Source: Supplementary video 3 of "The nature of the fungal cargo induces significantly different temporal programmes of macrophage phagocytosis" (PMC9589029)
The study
The authors use live-cell video microscopy to compare how primary mouse macrophages (thioglycollate-elicited, peritoneal, C57BL/6) deal with different fungi: several yeasts, and spores of two moulds. Macrophages and fungal cells are mixed at 1:1.

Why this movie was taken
It is one of six representative movies of fungus-macrophage interactions. The caption does not name the fungus. From the file order and the yeast-shaped cells it is probably live, wild-type Candida glabrata, but another yeast in the panel (S. cerevisiae or acapsular Cryptococcus neoformans) cannot be excluded. Three panels show the same field: left, LysoTracker Red (orange-red), which labels acidic compartments; middle, transmitted light; right, the two merged. Images are single-plane spinning-disk frames; the methods give one every 2 min. The printed clock runs from 0 to about 3 h 3 min; zero is the start of imaging, about 30 min after mixing. A scale bar is drawn but its length is not stated.

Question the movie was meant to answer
How do the macrophages and fungal cells behave and interact over time, and where is the acidic-compartment signal relative to the fungal cells?

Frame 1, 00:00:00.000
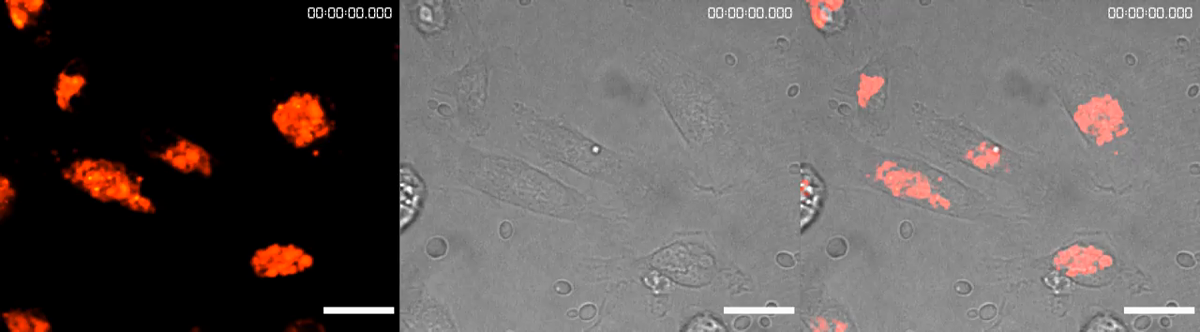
These are thioglycollate-elicited mouse macrophages, phagocytes that survey their surroundings with ruffles and protrusions, bind fungal wall sugars through surface receptors and engulf the cell into an actin-driven phagosome. Normally that phagosome then fuses with endosomes and lysosomes while the V-ATPase pumps in protons. LysoTracker, a weak base trapped wherever pH is low, reports acidity but does not separate lysosomes from late endosomes or acidified phagosomes. The experiment asks whether the macrophages capture these yeasts, probably *Candida glabrata*, and whether acid reaches them.

About 30 minutes after mixing, most yeasts are still free: small ovals, a few joined to a smaller partner that is probably a bud, lie scattered between the macrophages without LysoTracker signal. Several macrophages are adherent and well spread, some elongated, with thin, nearly transparent margins. Their acidic compartments are crowded into one mass in the cell body, as expected for lysosomes gathered near the microtubule-organizing centre, leaving the periphery almost unlabelled. The close-up resolves packed vesicles, with a few larger rounded bodies that could be enlarged lysosomes.

The macrophage at the upper-left edge is the exception: a refractile, yeast-sized oval sits within its acidic region, over a dimmer patch. It may have been engulfed before imaging began, though a single optical plane cannot separate internalization from overlap.

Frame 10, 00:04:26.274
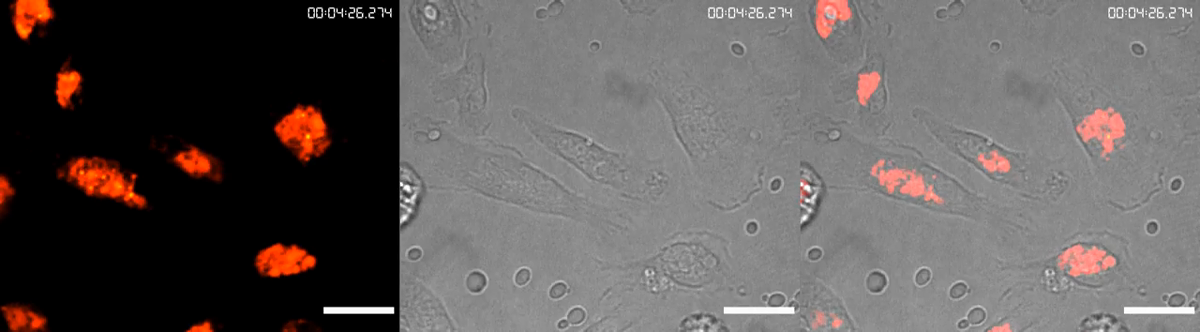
The macrophages are remodelling their edges and moving slowly, but I see no clear yeast capture. The central elongated macrophage develops a sharper, ruffled lobe at the end toward the lower-right of the cell group, joined to its body by a narrower neck. Actin assembly probably drives this ruffling. Its LysoTracker-positive mass shifts a short way toward that lobe but stays in the cell body, leaving the lobe largely unlabelled, so the new protrusion has not yet received a detectable acidic load.

The free yeasts change position by different amounts while the macrophages largely hold theirs. Without motility of their own, they are probably carried by fluid movement before adhering, which may also bring them within reach of macrophages. They remain LysoTracker-negative.

In the macrophage to the right, an outlying acidic vesicle comes to lie against the main cluster, and unlabelled gaps appear within it. This suggests vesicle traffic, though movement through the focal plane could contribute; no yeast outline fits the gaps.

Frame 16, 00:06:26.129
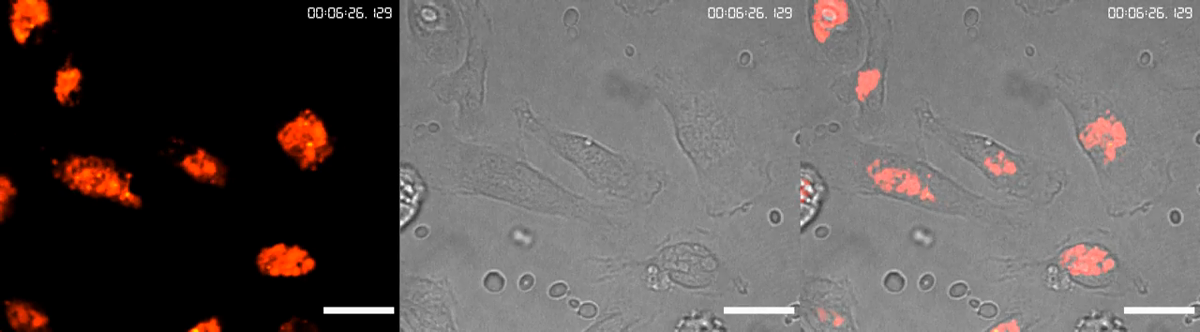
The macrophages are cycling between protrusion and retraction, still with no clear new capture. In the central elongated macrophage, the ruffled lobe has opened into a broader, smoother front and its neck has filled, while the opposite end has drawn into a knobbly tip. This would fit actin-driven spreading at one end and contraction at the other. The acidic mass edges toward the broad end but still does not enter the margin. The lower macrophage pulls in much of its thin veil, leaving slender processes.

Free yeasts shift by unequal distances, some leave their earlier positions, and an out-of-focus pair appears between the macrophages, so many are not yet anchored. They remain LysoTracker-negative.

The macrophage at the upper-left edge still holds its yeast-sized oval within the acidic region. Its persistence while the cell shifts favours an engulfed yeast over a passing overlap, though one plane cannot prove it.

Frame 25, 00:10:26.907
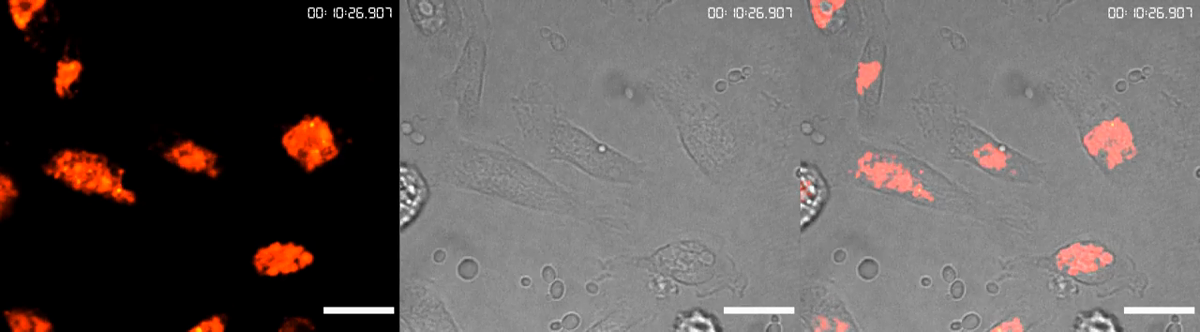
The central macrophage reverses its polarity: over four minutes its lower-right front narrows and withdraws, while the opposite, knobbly end first ruffles and then opens into a broad, thin veil. The acidic mass moves back toward that new front but stays in the cell body. Actin assembly has probably shifted from one end to the other, with the organelles following. With no yeast touching either end, this looks like searching rather than a response to contact. Its slender upper-left neighbour draws its side lobe into a spindle, while the lower macrophage spreads a veil again.

In the right macrophage, loose acidic vesicles gather into a more compact cluster, probably through inward transport, though focus may contribute.

Free yeasts, some in pairs or short chains, keep changing position and stay LysoTracker-negative; their regrouping is too fast to be growth. By contrast, the oval in the upper-left edge macrophage stays within its acidic region as that region shifts, which strengthens the case for an engulfed yeast. Its interior remains unlabelled, so acid may surround it without dye entering. I see no new capture.

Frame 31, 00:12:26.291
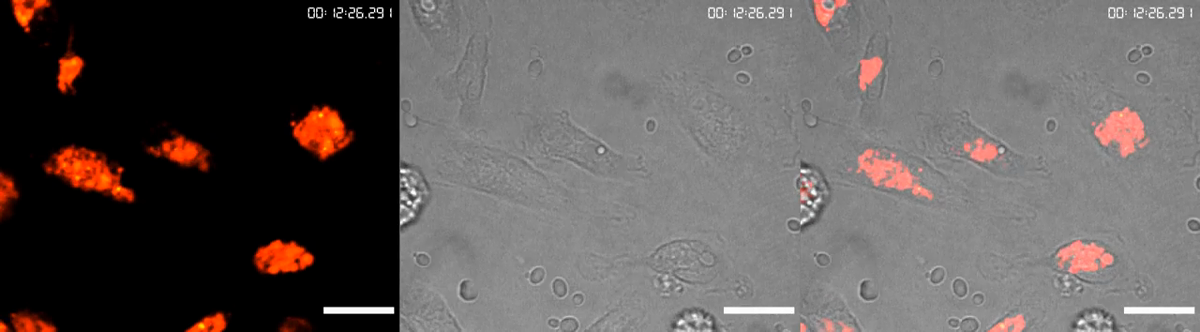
The central macrophage keeps its new front for now. The broad veil at its upper-left end has condensed into a more compact, ruffled margin, while the opposite end narrows into a knob-tipped tail. This would fit actin-driven ruffling at the front and contraction at the rear. Its acidic mass shifts further forward, with small vesicles scattered ahead of it, probably carried along microtubules.

The right macrophage moves its acidic cluster away from the free-yeast side of the central cell. The cluster's internal gaps keep nearly the same arrangement, so the organelles travel largely as a unit as the cell spreads. The lower macrophage withdraws one veil and extends another, while its acidic mass barely moves: edge and organelle movements need not be coupled.

A thin process now seems to link the elongated left-hand macrophage to yeasts at the field edge. It could be an exploratory filopodium or a retraction fibre, and contact is uncertain. The other free yeasts rearrange, still LysoTracker-negative, and I see no engulfment.

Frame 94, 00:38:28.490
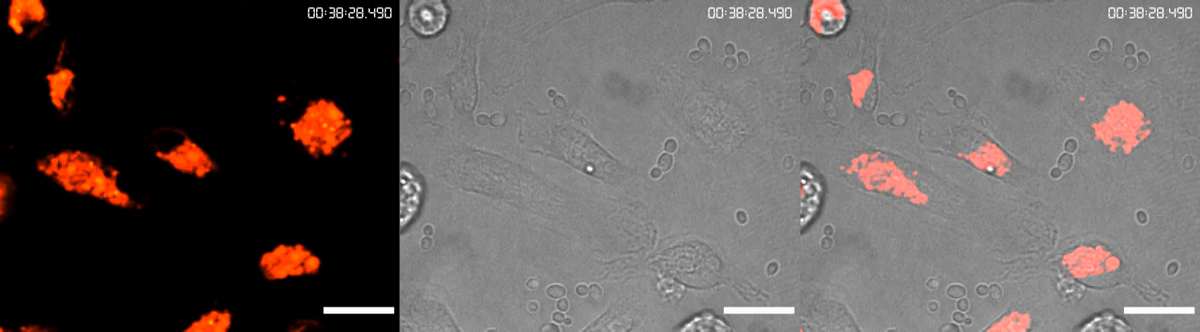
Twenty-six minutes on, the macrophages are still searching rather than capturing yeasts. The central macrophage keeps reversing: more than once it ruffles and carries its acidic mass toward the lower right, then brings the mass back. Faint LysoTracker-positive compartments now arc around an unlabelled oval there. With no yeast outline inside, it is probably the nucleus, though a vacuole is possible.

The upper-left edge macrophage has rounded up, perhaps by losing adhesion or contracting, with LysoTracker signal around its yeast-sized centre. This remains the best candidate for an engulfed yeast, but one plane cannot prove enclosure. The right macrophage keeps one small acidic vesicle apart from its cluster. The large left-hand macrophage spreads a broad, finely ruffled sheet from its lower-right end until its front borders the lower macrophage; almost no acidic vesicles enter it.

The free yeasts are budding. One group that drifts past the central macrophage can be followed: a joined pair with a tiny bud at about 0:26 has become three large cells by now. Drift also brings new cells into view. All remain LysoTracker-negative; those passing close to macrophages are not visibly taken up.

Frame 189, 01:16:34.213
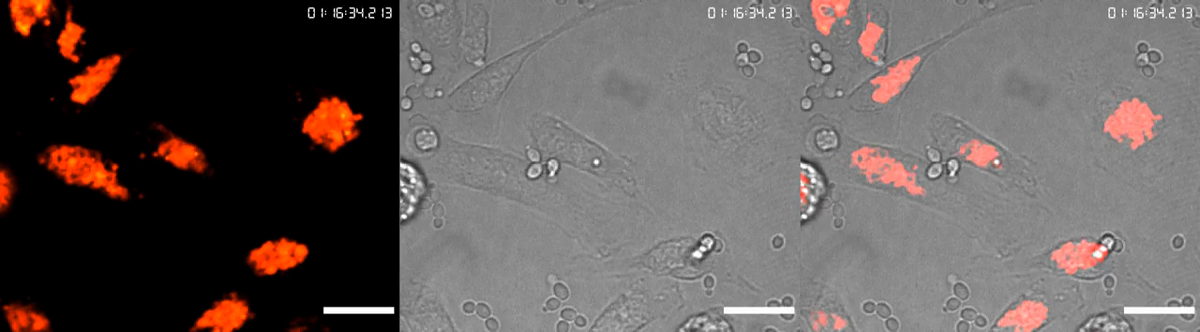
The first sustained macrophage-yeast contacts appear, but new capture is not proven. A small yeast cluster has collected between the tip of the central macrophage and its large left-hand neighbour, remaining close to that tip for more than ten minutes. Receptor binding to wall sugars could hold it there, although loose settling is possible. The cluster stays LysoTracker-negative.

The lower macrophage meets two separate groups. A single yeast touches its right end at about 0:56, rides over the cell body and reaches the lower edge by about 1:11, where it now hangs with a bud. A longer budding chain drifts in at about 1:06 and tips up over the opposite edge, highly refractile. The acidic mass shows no gap beneath them, which suggests surface attachment.

In the upper-left edge macrophage, a small bud emerges from the enclosed-looking oval at about 0:54 and enlarges, so this is probably a live yeast growing inside the cell.

An elongated macrophage migrates in and meets the slender upper-left cell at about 1:06; the slender cell then moves away, to lie beside the upper-left edge macrophage. Contact repulsion is possible, as is independent migration. Most yeasts remain free, and groups of three or more are now common, largely through budding.

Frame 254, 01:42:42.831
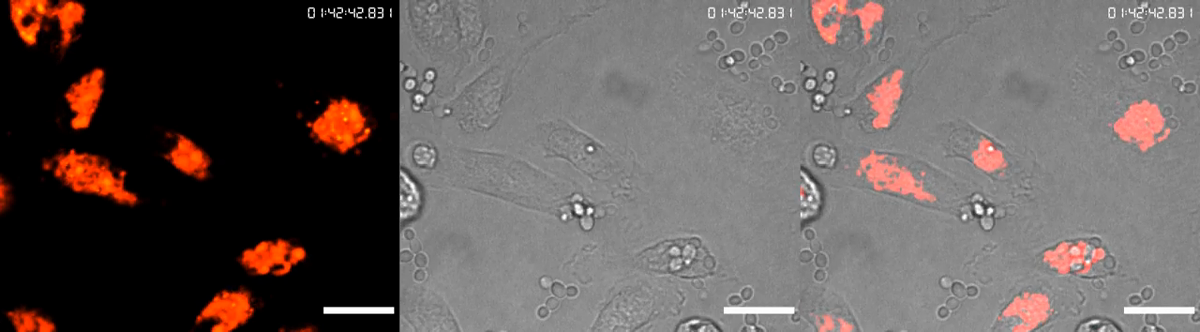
The lower macrophage now provides the first convincing uptake observed from start to finish. The refractile chain on its upper edge sinks in between about 1:25 and 1:27: its yeasts turn rounded and lie within the cell body, and matching unlabelled holes open in the acidic mass within the same two minutes. The earlier attachment was therefore probably an early stage of capture. LysoTracker surrounds the yeasts but does not fill them. Holes that open this fast fit displacement of lysosomes, although fusion is possible too, and a yeast wall and regulated cytosol could exclude dye. In other work, phagosomes holding viable *C. glabrata* acidify poorly, unlike those with heat-killed yeasts (PMC4006850). The yeast that crossed the cell earlier stays outside, on its lower edge.

The yeast cluster beside the central macrophage enlarges, probably by budding and joining, but swings between compact and chain-like forms. It overlaps the central macrophage at about 1:39, then lies by the large left-hand cell's tip, which suggests tethering without engulfment. That cell's few outlying acidic vesicles appear near the cluster but do not accumulate.

A pair of yeasts reaches the right macrophage's edge and turns pale, suggesting early uptake there. Larger free clusters show that extracellular growth is probably outpacing capture.

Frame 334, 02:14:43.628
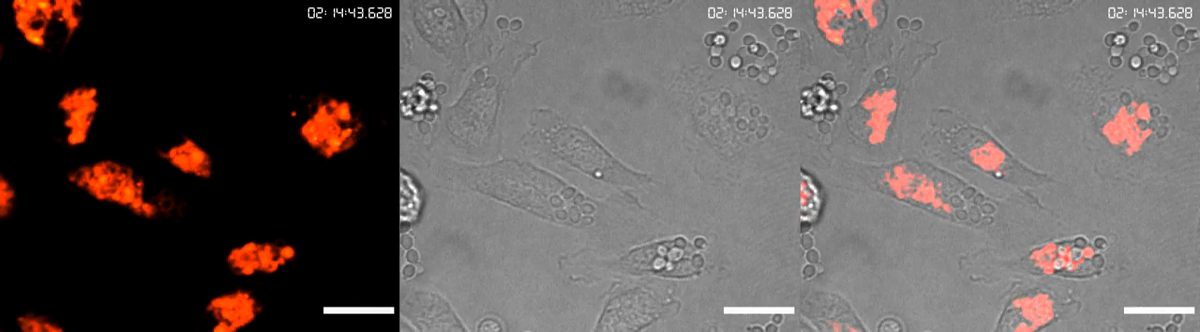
The large left-hand macrophage captures the yeast cluster at its tip. Dim LysoTracker rings appear around the first yeasts at about 1:45, ruffles surround the still refractile cluster at 1:48, and by 1:51 most yeasts lie rounded in the cell's end: rapid engulfment after a long tether. The rings are brightest at about 1:54 and about a third dimmer now, while most acidic compartments remain in the neighbouring mass. Free yeasts have no such rings, so they probably mark close-fitting, weakly acidic phagosomes. Limited lysosome delivery or blocked acidification could explain the low signal, but so could the small dye volume in a thin lumen.

Other macrophages follow. The right macrophage keeps its first pair and flattens a refractile group landing at about 1:56; its acidic mass becomes notched around them, with no strong rings, so displaced lysosomes fit as well as fusion. The elongated newcomer at the upper left receives a refractile pair at 2:11, which lies flat in its upper end two minutes later.

The lower macrophage keeps its yeasts in unlabelled gaps, and a small bud on one of them enlarges, so captured yeasts probably still grow. A refractile pair rides on its right edge without entering. The central macrophage cycles its edges without clear cargo, and free clusters remain large.

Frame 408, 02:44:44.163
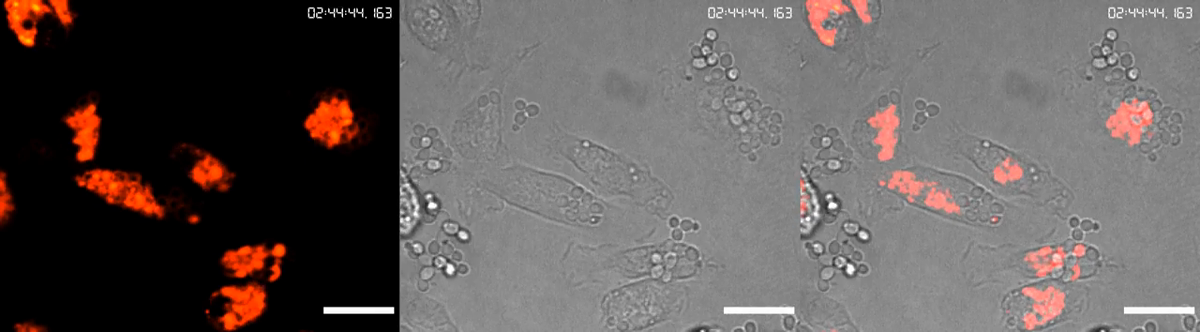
The captured yeasts remain mostly in unlabelled or dimly rimmed spaces, but one breaks that pattern. At the yeast-packed end of the large left-hand macrophage, LysoTracker fills one yeast-sized body over about eight minutes, while the neighbouring rings stay dim. The yeast there turns dark-rimmed with a bright speck as the signal climbs. A lysosome alone is therefore unlikely; an acidifying phagosome or dye entering a damaged yeast fits better. A small acidic vesicle briefly appears among the same yeasts, suggesting that some lysosomes can reach them, without showing fusion.

A refractile cluster settles on the right macrophage, and between 2:35 and 2:37 most of its yeasts flatten into the cell's plane, where they stay. Binding is likely; how many are engulfed is unclear. In the elongated newcomer, faint rings formed around its captured pair soon after the pair flattened, at about 2:16, and persist.

In the lower macrophage, acidic compartments split into two groups with yeasts between them, consistent with displacement; the budded yeast's daughter has grown to more than half its neighbours' size. The central macrophage touches a free cluster with its upper-left end at about 2:41 but draws back, and free clusters persist. At the far end of the left-hand macrophage, another refractile cluster has just flattened, with faint signal around it.

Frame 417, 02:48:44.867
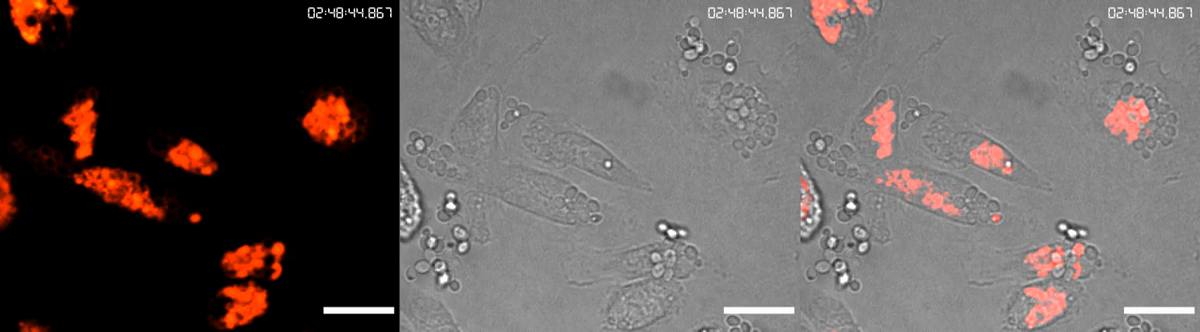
The central macrophage repolarizes and crawls toward the upper-left group. Its leading end broadens and reaches a small free yeast cluster beside the elongated newcomer, while the knobbly opposite end narrows into a tail. Actin-driven extension with rear contraction probably powers this. The acidic mass moves forward mainly in the second half of the interval but remains toward the rear, behind a faintly outlined unlabelled area that is probably the nucleus. Contact is likely; engulfment is not visible.

At the upper-left end of the large left-hand macrophage, the yeasts that have just flattened gain distinct LysoTracker rings, in a row that leads to the cell's acidic mass. Free, refractile yeasts show no signal, so the rings accompany capture rather than mere presence of dye. A thin macrophage margin is probably enclosing them, although I cannot trace it around every yeast.

The filled body at the other end of that macrophage brightens further while its neighbouring rings stay dim, making a passing vesicle less likely. The right and lower macrophages retain their yeasts, and free clusters remain.

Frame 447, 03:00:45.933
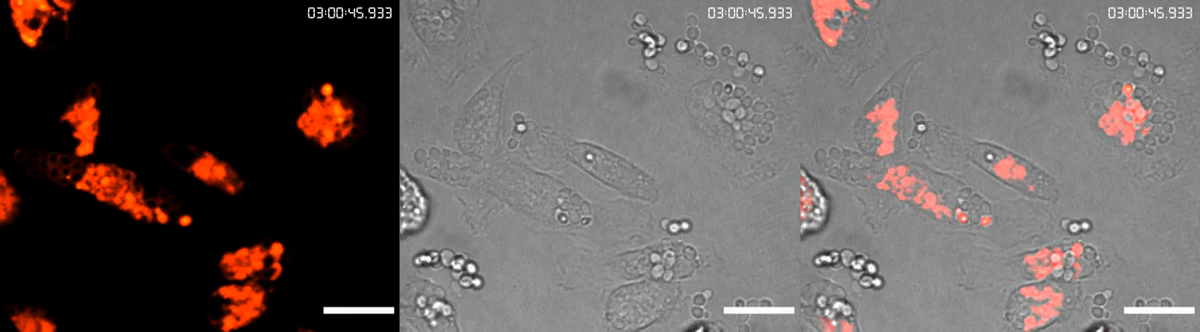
Yeast-sized compartments are acquiring strong acidic signal one at a time. In the large left-hand macrophage, the earlier body stays bright, and a second, only dimly labelled at 2:58, fills within the last two minutes between it and the acidic mass. In the right macrophage, another fills at the margin at about 2:58 and is brighter two minutes later. Each coincides with a yeast that turns dark-rimmed with a bright speck as the signal rises, while its neighbours stay pale and dim or unlabelled. A small lysosome is unlikely. Individual phagosomes may be acidifying, or dye may be entering yeasts that have lost integrity; LysoTracker cannot tell which, nor does it prove killing, though the optical change shows that the yeast itself is altered.

The ringed yeasts at the left-hand macrophage's upper-left end now lie inside an outline continuous with the cell, so their uptake is likely.

The central macrophage stays at the free cluster until about 2:53, then shortens and shifts its body and acidic mass toward the lower right. From about 2:58 a thin veil extends back to the cluster. Repeated contact has therefore not yet committed it to engulfment. Free clusters persist.

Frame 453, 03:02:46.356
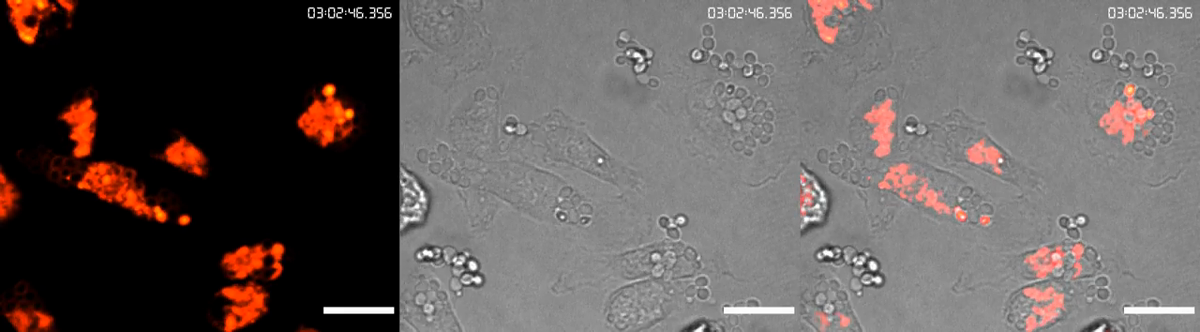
The infected macrophages keep their yeasts while strong acidity stays confined to a few compartments. In the large left-hand macrophage, both filled bodies remain bright and the neighbouring rings stay dim. The right macrophage gains a second bright body at the edge of its acidic mass. Unlike the others it has no matching dark-rimmed yeast, so it could be a phagosome just starting to acidify or a lysosome cluster.

The central macrophage reverses once more: its lower-right end narrows to a tail, the opposite end ruffles beside the free cluster, and the acidic mass moves that way. The small refractile granule that this cell has carried since the start changes place little as the mass passes it. It is smaller than a yeast and has no acidic rim, so a lipid droplet or surface particle fits better than phagosomal cargo. The elongated newcomer withdraws its pointed tip, leaving its captured pair more evident at that end.

In a macrophage at the bottom-left edge, yeasts that landed a few minutes earlier lose refractility, and dim LysoTracker rings appear around them, the same sequence as in the other captures, so uptake is likely. Free clusters persist, so capture has not cleared the yeasts within three hours, and most captured ones lack strong acidic signal.

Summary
Thioglycollate-elicited macrophages search with actin-driven protrusions, bind yeasts and enclose them in phagosomes that lysosomes may then acidify. Here searching dominated the first hour, although one edge macrophage already held a probable yeast at the start. The central macrophage reversed polarity repeatedly to the end, while most yeasts drifted free and budded. Contacts lasted from about 1:06. Uptake itself was quick: the lower macrophage took in a chain at 1:25 to 1:27, and the large left-hand macrophage took in its tethered cluster at about 1:45 to 1:51. The right macrophage gained yeasts from about 1:40 and a large cluster at 2:35 to 2:37; an elongated newcomer took a pair by 2:13.

Most captured yeasts lay in LysoTracker-negative gaps or dim rings. From about 2:40, strong signal filled a few yeast-sized bodies, one at a time.

The newcomer entered from about 0:46, met the slender upper-left cell at 1:06 and took its place; the slender cell moved beside the upper-left edge macrophage.

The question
The movie answers this partly. Macrophages capture yeasts slowly and unequally, and free clusters persist at 3:02. Acidic compartments mostly sit beside or between captured yeasts. Free yeasts show no signal; dim rings appear as yeasts flatten into a macrophage. The exceptions at 3:02 are filled bodies in the left-hand and right macrophages. One plane leaves engulfment uncertain for some yeasts, especially in the right macrophage. LysoTracker cannot separate displaced lysosomes from fused ones, measure luminal pH reliably, or reveal killing. The images do not identify the species, though small budding cells without hyphae fit *C. glabrata*.

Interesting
Neighbouring yeasts in one macrophage differ sharply in acidic signal, and filled ones turn dark-rimmed. One engulfed yeast in a companion movie of a larger yeast does the same. Phagosomes may mature independently, or a yeast may lose integrity and admit dye; in other work heat-killed, but not viable, *C. glabrata* lies in acidified phagosomes (PMC4006850). I am confident of the difference, not its cause. A ratiometric pH probe on the yeast wall, with LAMP1 and a fungal viability reporter, would separate these.

Captured yeasts probably keep growing: a bud enlarges on the oval in the upper-left edge macrophage after 0:54, and another in the lower macrophage from about 1:42. Confidence is moderate, because one plane cannot prove enclosure. An inside/outside stain with a division-dilution dye would test it.

The central macrophage touched one free cluster repeatedly from 2:41 without visible cargo. Weak receptor engagement could explain this. Confidence is low with one cell. Tracking many contacts while blocking Dectin-1, and comparing opsonized yeasts, would test it.

Clear uptake came late, as yeasts clustered. Rising yeast density, settling or wall sugars exposed during budding could promote it; confidence in the cause is low. Adding single or pre-clustered yeasts at matched dose would distinguish these.

